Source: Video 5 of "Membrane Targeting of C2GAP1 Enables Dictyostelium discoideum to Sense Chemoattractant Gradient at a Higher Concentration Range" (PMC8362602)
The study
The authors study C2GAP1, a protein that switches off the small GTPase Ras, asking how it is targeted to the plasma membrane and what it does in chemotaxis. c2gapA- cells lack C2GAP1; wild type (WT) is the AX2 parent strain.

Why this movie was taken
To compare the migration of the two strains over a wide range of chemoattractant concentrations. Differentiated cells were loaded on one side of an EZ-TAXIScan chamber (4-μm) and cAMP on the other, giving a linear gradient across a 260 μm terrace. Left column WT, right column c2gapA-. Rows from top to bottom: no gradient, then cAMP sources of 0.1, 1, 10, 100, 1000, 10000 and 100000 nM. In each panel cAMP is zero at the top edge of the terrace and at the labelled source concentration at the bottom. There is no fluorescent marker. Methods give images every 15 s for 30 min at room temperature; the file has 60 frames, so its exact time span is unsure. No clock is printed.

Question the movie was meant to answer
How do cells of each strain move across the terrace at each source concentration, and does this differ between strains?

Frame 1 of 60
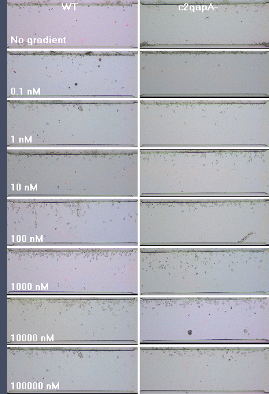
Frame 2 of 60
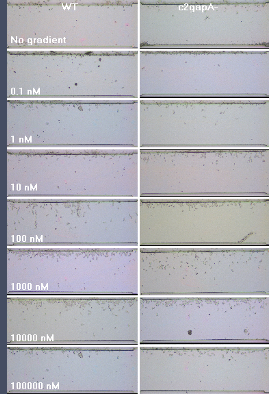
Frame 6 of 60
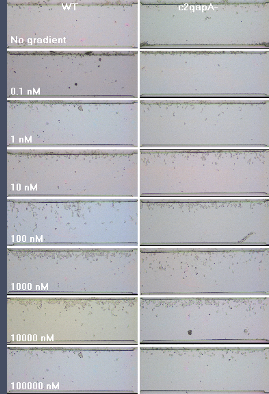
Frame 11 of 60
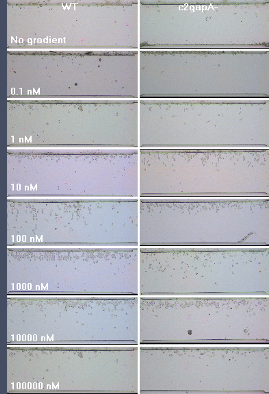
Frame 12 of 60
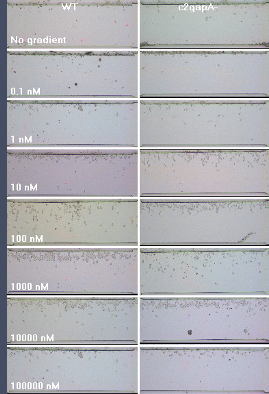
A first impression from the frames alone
The weakest-but-one and strongest WT gradients show the same cells. Seen in frames: both panels show the same clump at the loading edge, the same isolated cells and the same slight changes throughout, with no lag. Inference: only one of these conditions is shown, so the WT response at one end of the range is missing. This matters because the claim at stake is where each strain's working range begins and ends, and a poorly moving population would look plausible under either label.

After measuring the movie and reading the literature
One recording shown under two cAMP doses
In this chemotaxis movie the wild-type panels labelled 1 nM and 100,000 nM cAMP are the same recording, and in the paper's track figure 14 of 20 wild-type tracks at one of these labels end where tracks at the other do, so one end of the wild-type dose range is not visibly documented.

Not testable here: the original acquisitions and the data behind Figure 4B are not available, so the true dose of the shared footage and the cause stay open. Matching the figure's tracks directly to movie cells was also inconclusive.

The movie asks over what range of cAMP sources wild-type and c2gapA- Dictyostelium climb a gradient. The first reader noticed that the wild-type panels labelled 1 nM and 100000 nM look alike. They are the same recording.

After a one-row shift the panels correlate at 0.73-0.78 in all 60 frames, and each frame matches its own number best, 60 times of 60. No other pair of 119 exceeds 0.29. Debris is not the reason: 86% of 1209 cell-like spots have a partner at the same frame, 39% when time is shifted by 15 frames, and 1-15% in other panels. Four of four cells tracked separately end at the same places. Colour flicker, which two recordings would not share, correlates at 1.00 here and at most 0.26 elsewhere. The match is not pixel-perfect, as expected for a resampled, compressed copy.

The paper does not mention this, and its Figure 4A appears to repeat it. Tracks for wild type at 1 nM and 100 uM are drawn at different horizontal scales and with partly different cells, but 14 of 20 track ends coincide after one rescaling. Random arrangements give 3-6, and the nine other pairings with three real control panels give 2-6. The ends were digitised by eye from a small figure. Six do not match. Figure 4B nevertheless gives about 82 and 120 um of path, although nine cells visible in both panels advance by the same 52 um. Other cells or data may lie behind the bars.

The consequence is limited. Neighbouring wild-type doses are distinct recordings, and the figure still shows wild type moving poorly at 0.1 nM and well at 10 nM. What is lost is one end of the wild-type range. If the footage is 1 nM, wild type's advantage at 100 uM has no visible wild-type recording. If it is 100 uM, the mutant's advantage at 1 nM lacks one. I lean slightly to 1 nM.

An honest file mix-up suffices as a cause. No correction was found in PubMed Central. As biology this is an artefact; its use is as a caution to anyone relying on the dose range.

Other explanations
1. Two similar fields, or two takes of one chip with shared debris (<1%). For: static specks would match, and 35-39% still match when time is scrambled. Against: moving cells match at zero lag, and colour flicker matches at 1.00.
2. Decoding or compression copying a block (<1%). For: low-resolution AVI. Against: the panels differ by a sub-pixel resample offset, and matching tracks occur in the separately made figure.
3. Movie-only slip, with Figure 4A tracks from two distinct fields (about 5%). For: 6 of 20 ends do not match, horizontal scales differ, Figure 4B bars differ, and mapping the tracks onto the movie is not decisive. Against: 14/20 coincidences with controls at 2-6.
4. One chamber legitimately serving as both conditions (<1%). Against: labels differ 100,000-fold and the legend gives each row its own source concentration.

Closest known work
PMC8362602 (source, opened): contains the duplication and does not report it.
PMC13163001 (Cells 2026, passages opened) is the nearest other paper: same mutant, WT and c2gapA- re-orientation at 10 uM, 100 nM and 1 nM. It differs in assay and neither mentions nor corrects this movie; it has no 100 uM migration data in the passages read.
PMC9630474 (2022 review, passages opened): RasGAP control of concentration range; no correction in the passages read.
PMC4941872 (abstract only): image duplication is a known class of error; it does not cover this paper.
Left as new: only this specific instance, its extension to Figure 4A, and which comparison it affects. Corrigendum searches found none (PubMed Central only). The 2017 C2GAP1 paper was not found.

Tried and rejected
All 120 panel pairs checked for other duplicates: none. Time lag: none. Static debris alone: rejected, the match falls from 86% to 35-39% when time is scrambled. Figure-to-movie endpoint mapping: not decisive. Deciding the true label: only a weak hint. Added after review: Figure 4A endpoint matching against three real control panels, which gave 2-6 matches. First fitting script returned no output, rewritten as a check. Could not be run: comparison with original acquisitions or the data behind Figure 4B.

